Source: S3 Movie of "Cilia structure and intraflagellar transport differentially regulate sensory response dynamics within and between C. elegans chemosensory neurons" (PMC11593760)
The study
The authors disturb cilia structure or intraflagellar transport (IFT, the motor-driven transport that builds cilia) in two C. elegans chemosensory neuron types, ASH and AWA, and measure responses to chemicals and the location of signalling proteins.

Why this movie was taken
It belongs to the part on how AWA adapts to repeated odour, and looks at an odorant receptor in the dendrite, which links the cilium to the cell body. The signal (grey/white) is endogenously tagged ODR-10::split-GFP, the receptor for the odorant diacetyl, in AWA; diacetyl was added at a 10^-4 dilution. The caption names no mutation, so the background is presumably otherwise wild type. Animals are one-day-old adult hermaphrodites immobilised with tetramisole, imaged by spinning disk confocal. Single panel; printed labels mark the direction of the cilia (left) and soma (right). Captured at 4 frames per s for 30 s (120 frames), played at 20 frames per s. No scale bar or clock.

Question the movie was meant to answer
With diacetyl added, is ODR-10 signal seen in the AWA dendrite, and does any of it move, and if so in which direction?

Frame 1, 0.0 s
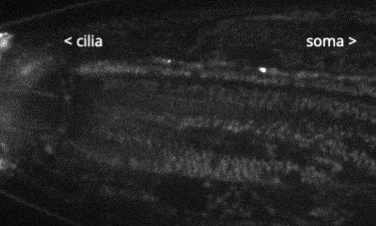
AWA is a paired olfactory neuron. Each cell sends one long dendrite from its soma, near the nerve ring, to the nose, where it ends in a branched cilium. ODR-10, the G-protein-coupled receptor for diacetyl, is made in the soma and, from other work, packed into vesicles that microtubule motors carry along the dendrite. It is then inserted near the ciliary base and concentrated in the ciliary membrane, where it meets odour. Receptor can also be endocytosed around the ciliary base, and some of that cargo may travel back to the soma. With diacetyl present, the movie asks whether ODR-10 is in the dendrite and which way it moves, as receptor removal could contribute to adaptation.

At this moment most visible ODR-10 sits at the nose, in two strong patches at its edge that probably mark the left and right AWA endings. Along what is probably one dendrite, two compact puncta stand out, a bright, slightly elongated one and a fainter one nearer the cilium. They are probably vesicles or endosomes carrying receptor. The dim, textured bands around them are more likely tissue autofluorescence. One frame cannot separate outgoing from returning cargo, nor show that diacetyl caused these puncta.

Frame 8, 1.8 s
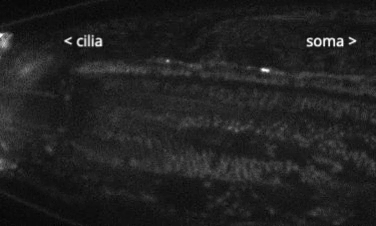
AWA's dendrite now shows ODR-10 carriers on the move, mostly toward the soma but not only. The bright punctum creeps about a third of its own length somaward while the surrounding tissue stays put, so this is real displacement within the dendrite rather than animal drift. The fainter punctum nearer the cilium barely shifts, suggesting that it is paused or tethered. Much dimmer specks already run somaward, two between these puncta and probably two ahead of the bright one.

The bright compartment also stretches along the dendrite, and from about 1 s a faint speck emerges at its ciliary end and runs toward the cilium, opening a gap longer than the compartment itself. This could be a small carrier budding from a larger endosome, or an independent vesicle that had been hidden in its glare.

In another C. elegans sensory dendrite, that of PHC, microtubules lie mostly minus-end out (PMC3591006). If AWA is similar, dynein would drive ciliaward cargo and kinesins somaward cargo. Opposing motors could explain both the stretching and the slow progress, but that is a guess, and nothing yet ties the movement to diacetyl.

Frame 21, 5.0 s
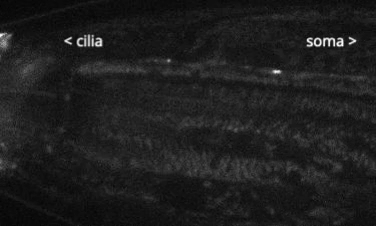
The dendrite moves its brightest ODR-10 compartment somaward in a pause-and-run pattern. The compartment barely advances until about 4 s, then covers a little more than its own length in the next second. The surrounding tissue and the fainter punctum stay almost still, which rules out animal drift as the cause. An abrupt start like this suggests a motor engaging or an opposing motor or tether letting go, with kinesin the likely driver if AWA microtubules are oriented as in other sensory dendrites.

Dimmer carriers also travel somaward. Two specks between the two puncta advance at a similar speed until about 3 and 4.5 s before they are lost in background, and another runs far ahead of the bright compartment. Several receptor carriers therefore seem to share this transport machinery.

The speck that separated toward the cilium keeps going until about 2.8 s, ending more than two compartment lengths from where it emerged. It then stops and fades, and by 5 s a similar faint speck in the same place is creeping somaward; it may have reversed, or this may be a second carrier. Transport is thus two-way, with somaward movement dominant. That is consistent with retrieved receptor, though an unstimulated comparison would be needed to link it to diacetyl.

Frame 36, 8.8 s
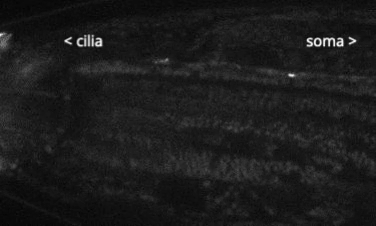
AWA's brightest ODR-10 compartment runs toward the soma, then slows almost to a stop. It covers most of its distance by about 7 s and has barely advanced since, while nearby tissue holds position. It also rounds up as it slows and is elongated again at 8.8 s. This fits a deformable endosome or vesicle cluster that lengthens when motors pull on it and relaxes when they disengage or are opposed, though slight focus or orientation changes could contribute.

Behind it, a faint speck follows somaward, and a second appears farther back from about 7 s. They strengthen the idea that several receptor carriers share the same transport route.

The carrier nearer the cilium stays paused, but dim specks on its ciliary side creep somaward toward it from about 5 s, brighten around 8 s and by 8.8 s form a short streak with it. Their separate approach favours incoming cargo over an extension of the paused compartment toward the cilium. It also shows that some receptor carriers reach this stretch from the ciliary side, although none is followed back to the cilium itself.

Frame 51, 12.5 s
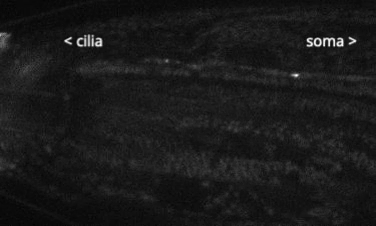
AWA's brightest ODR-10 compartment keeps creeping toward the soma, but only by slightly less than its own length, most of it before 10.5 s. After that it stays nearly in place, lengthening and rounding up without a net run. Continued stretching while stalled suggests that motors are still attached but held back, perhaps by opposing dynein or a local obstacle; slight focus changes could also alter its outline. The faint follower behind it reaches its ciliary edge by about 11.3 s and can no longer be picked out, having merged, drawn alongside or faded.

Near the cilium, the short streak resolves into a row of two or three specks at about 9.5 s, then contracts to one compact punctum by 10.5 s. From there carriers go on toward the soma: a dim one probably leaves at about 9.3 s, and a clearer one just after 11.2 s, which is well separated by 12.5 s. The paused carrier holds its position and does not end up clearly brighter, so this spot looks like a place where small carriers arrive, wait and depart rather than one growing endosome. No convincing ciliaward run is visible in this interval.

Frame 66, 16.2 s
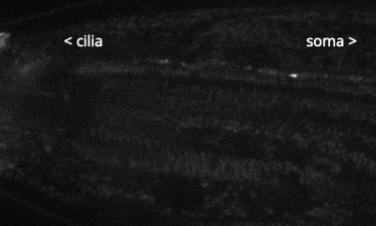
AWA's brightest ODR-10 compartment has now stalled, and between about 13.2 and 13.5 s it steps abruptly back toward the cilium by just under half its length. Neighbouring tissue hardly moves, so this is a real recoil, as if a pulling motor had let go or dynein had briefly won. It then stays nearly still.

Smaller carriers on the same dendrite keep moving. A dim speck leaving the paused carrier nearer the cilium advances somaward until about 16 s, at roughly the speed of the bright compartment's earlier run, with another following from the same place. A speck that settles behind the bright compartment at about 13.5 s stays put, but a second carrier parts from it near 14 s and runs somaward through the gap. Ahead of the bright compartment, a speck first seen just beyond it at 13.5 s heads for the soma. The stall is therefore local to the large compartment rather than a failure of dendritic transport.

On the ciliary side of the paused carrier, a dim carrier arrives by about 14.3 s, which explains why the paused carrier spreads into a short streak again. Around 15 to 16 s a very faint speck may also move from the bright compartment toward the cilium, crossing the somaward one.

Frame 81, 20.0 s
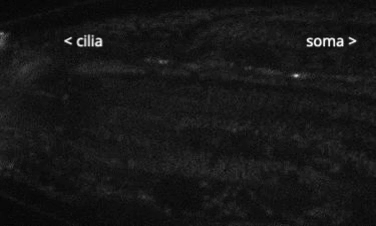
AWA's brightest ODR-10 compartment gives up its stall and creeps toward the soma again, by a little under half its length over nearly 4 s. The surrounding tissue drifts slightly the other way, so drift cannot be the cause. This is far slower than its earlier run, as expected if motors stay attached but are mostly held back.

Small carriers do better. The speck approaching from behind reaches the bright compartment at about 18.2 s and is no longer separate, and by 20 s a similar speck stands just ahead of it on the soma side. A small carrier may have passed the stalled compartment, or cargo may have joined it and left again. The follower from the paused carrier also runs somaward until about 18 s, then slows and fades.

One carrier goes the other way: a dim speck behind the bright compartment moves toward the cilium by more than a compartment length, until it meets the stationary speck at about 18.3 s, which then briefly brightens. Ciliaward drift of the tissue is far too small to account for it.

The paused carrier stays put while its streak extends on its ciliary side, and a dim carrier is seen approaching from that direction between about 16 and 20 s. Its departure from the cilium is not visible.

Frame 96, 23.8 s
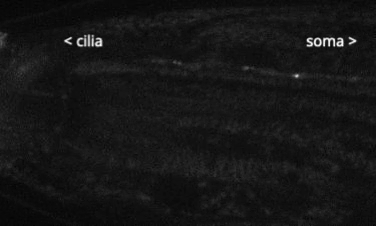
AWA's long-paused ODR-10 carrier near the cilium finally leaves its station and heads for the soma. It creeps at first, then from about 21 s resolves into two specks that advance one behind the other. By 23.8 s the leading one has covered more than twice the bright compartment's own length, leaving dimmer signal behind, some of it carriers that have come in from the ciliary side. Any tether was therefore temporary. The carrier may have split, or it may have been two adjacent carriers all along, as its double outline at 20 s hints.

The bright compartment stalls again and rounds up, so drift cannot explain the other carriers' movement. The speck that appeared on its soma side keeps running ahead of it throughout, so the route beyond is open and the stall belongs to the large compartment. The stationary speck behind it also holds position until a follower catches up from the ciliary side; at 23.8 s the pair looks like one brighter, elongated structure. This follower is probably the carrier that left the paused carrier's station several seconds earlier, which would mean that cargo travels from one pause site to the next.

Most convincing motion remains somaward, consistent with receptor retrieval. Whether diacetyl drives it still cannot be judged without an unstimulated comparison.

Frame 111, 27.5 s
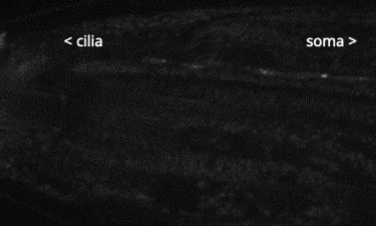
AWA's brightest ODR-10 compartment escapes its stall and makes its longest run yet, five to six of its own lengths toward the soma at a fairly steady pace similar to its earlier fast run. Whatever held it was therefore reversible. It stays compact but dims more than the surrounding tissue does; slight defocus could explain that as well as loss of receptor.

The structure behind it also starts moving somaward, more slowly, so the gap between them widens, and it leaves a dim speck at its pause site. It moved while still well separated from the bright compartment, which makes a physical queue less likely than separate pause sites.

The two carriers that left the ciliary-side station now part company. The leading one advances until about 27 s. The trailing one pauses, then reverses at about 25.3 s and runs back toward the cilium by two to three bright-compartment lengths, reaching its old station at about 27.5 s. Tissue drifts the same way but far too little to explain it. The ODR-10 signal that builds at the vacated station is therefore at least partly a returning carrier. A much fainter speck probably also heads ciliaward from there between about 23.8 and 26 s. The same stretch of dendrite carries receptor both ways, probably by switching between kinesin and dynein; somaward movement still predominates, and dependence on diacetyl remains untested here.

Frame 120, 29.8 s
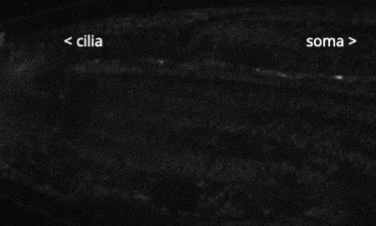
AWA keeps carrying ODR-10 toward the soma to the end of the recording. The brightest compartment advances about three of its lengths, slowing between about 28.2 and 29 s and then running again, so even its longest trip is interrupted. It brightens after 29 s, so the earlier dimming was probably defocus rather than receptor loss or bleaching.

The structure behind it now moves faster, closing some of the gap. It resolves into a dim leading speck and a slower trailing one that had stayed at the pause site until about 28 s, so these were probably separate carriers, though splitting is possible. Nearer the cilium, the carrier that had returned to the old pause site stays there and, with the streak around it, condenses to one punctum. Its former partner slips back slightly, then creeps on somaward and fades, perhaps splitting. A faint speck still closer to the cilium moves somaward from about 28.5 s, its origin unseen.

Overall, ODR-10 is present in the dendrite and its movement is mostly somaward, with a few short ciliaward runs. That bias fits retrieval during adaptation, but the movie alone shows neither ciliary origin nor dependence on diacetyl.

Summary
AWA makes ODR-10 in its soma and concentrates it in the cilium. The dendrite between them can carry receptor both ways, probably in vesicles or endosomes moved by opposing microtubule motors. Here the dendrite holds one bright ODR-10 carrier and at least a dozen dimmer ones, most of which move toward the soma in runs and pauses. The brightest advances early (0–7 s, with a fast run from 4 s), slows, steps back slightly at about 13.4 s and is nearly stalled from about 10 to 24 s. It then makes its longest run, interrupted briefly near 28.5 s, and ends roughly twelve to fifteen of its own lengths closer to the soma. During its stall, small carriers reach it from behind and others run on ahead. A carrier paused near the cilium leaves as two specks from about 21 s; one continues somaward, and the other turns back at 25.3 s and returns to the old site. The tissue itself creeps about one bright-carrier length toward the cilium, mostly after 14 s, so drift does not explain the somaward movement and slightly hides it. Nose and tissue signal both dim, as expected from bleaching. The nose signal falls further, but it also slides toward the edge of the view, so this does not show that cilia lost receptor.

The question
Yes: with diacetyl present, ODR-10 is in the AWA dendrite, and much of it moves, mostly toward the soma. The brightest carrier shows this most clearly between 4.0 and 7.0 s and between 24.0 and 29.8 s. Its near-standstill between 16.2 and 23.8 s shows that movement is intermittent. Many dimmer carriers run the same way, some arriving from the ciliary side of the main pause site. A minority run toward the cilium: a speck emerging from the bright carrier (1.0–2.8 s), one moving back to the second pause site (16.2–18.3 s) and, most clearly, the carrier that turns back (25.3–27.5 s). The movie answers presence and direction clearly for this dendrite: two-way transport with a strong somaward bias. It only partly supports retrieval during adaptation, because it shows one animal, without an unstimulated comparison, and no carrier is seen leaving the cilium.

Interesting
1. Carriers may share preferred pause sites. ODR-10 collects, leaves, returns and collects again at one place near the cilium, and carriers arrive at and depart from a second place behind the bright carrier. At least one probably travels from the first to the second. These could be sorting stations or microtubule ends. Fairly sure of the first, moderately sure of the second. Test: kymographs from many animals, with endosome and microtubule-end markers.

2. While the bright carrier is stalled, a speck reaches it from behind at about 11.3 s and another at about 18.2 s, and about two seconds after each a similar speck appears ahead of it. Small carriers may pass it, or it may be an endosome that takes in and releases cargo. It also stretches and rounds up, as if pulled by opposing motors, though focus can alter shape. Low confidence in choosing between these. Test: faster, higher-resolution imaging with RAB-5 or RAB-7 markers, and kinesin or dynein mutants.

3. Ciliaward runs are few and short, and at least one is a reversal of a carrier that had been going somaward. None crosses the whole stretch, although new receptor must reach the cilium. Outgoing vesicles may be too dim or too fast for four frames per second, or rare in this window. Sure that somaward movement dominates, unsure why. Test: faster imaging with and without diacetyl, and photoconvertible ODR-10 converted separately at the cilium and soma.

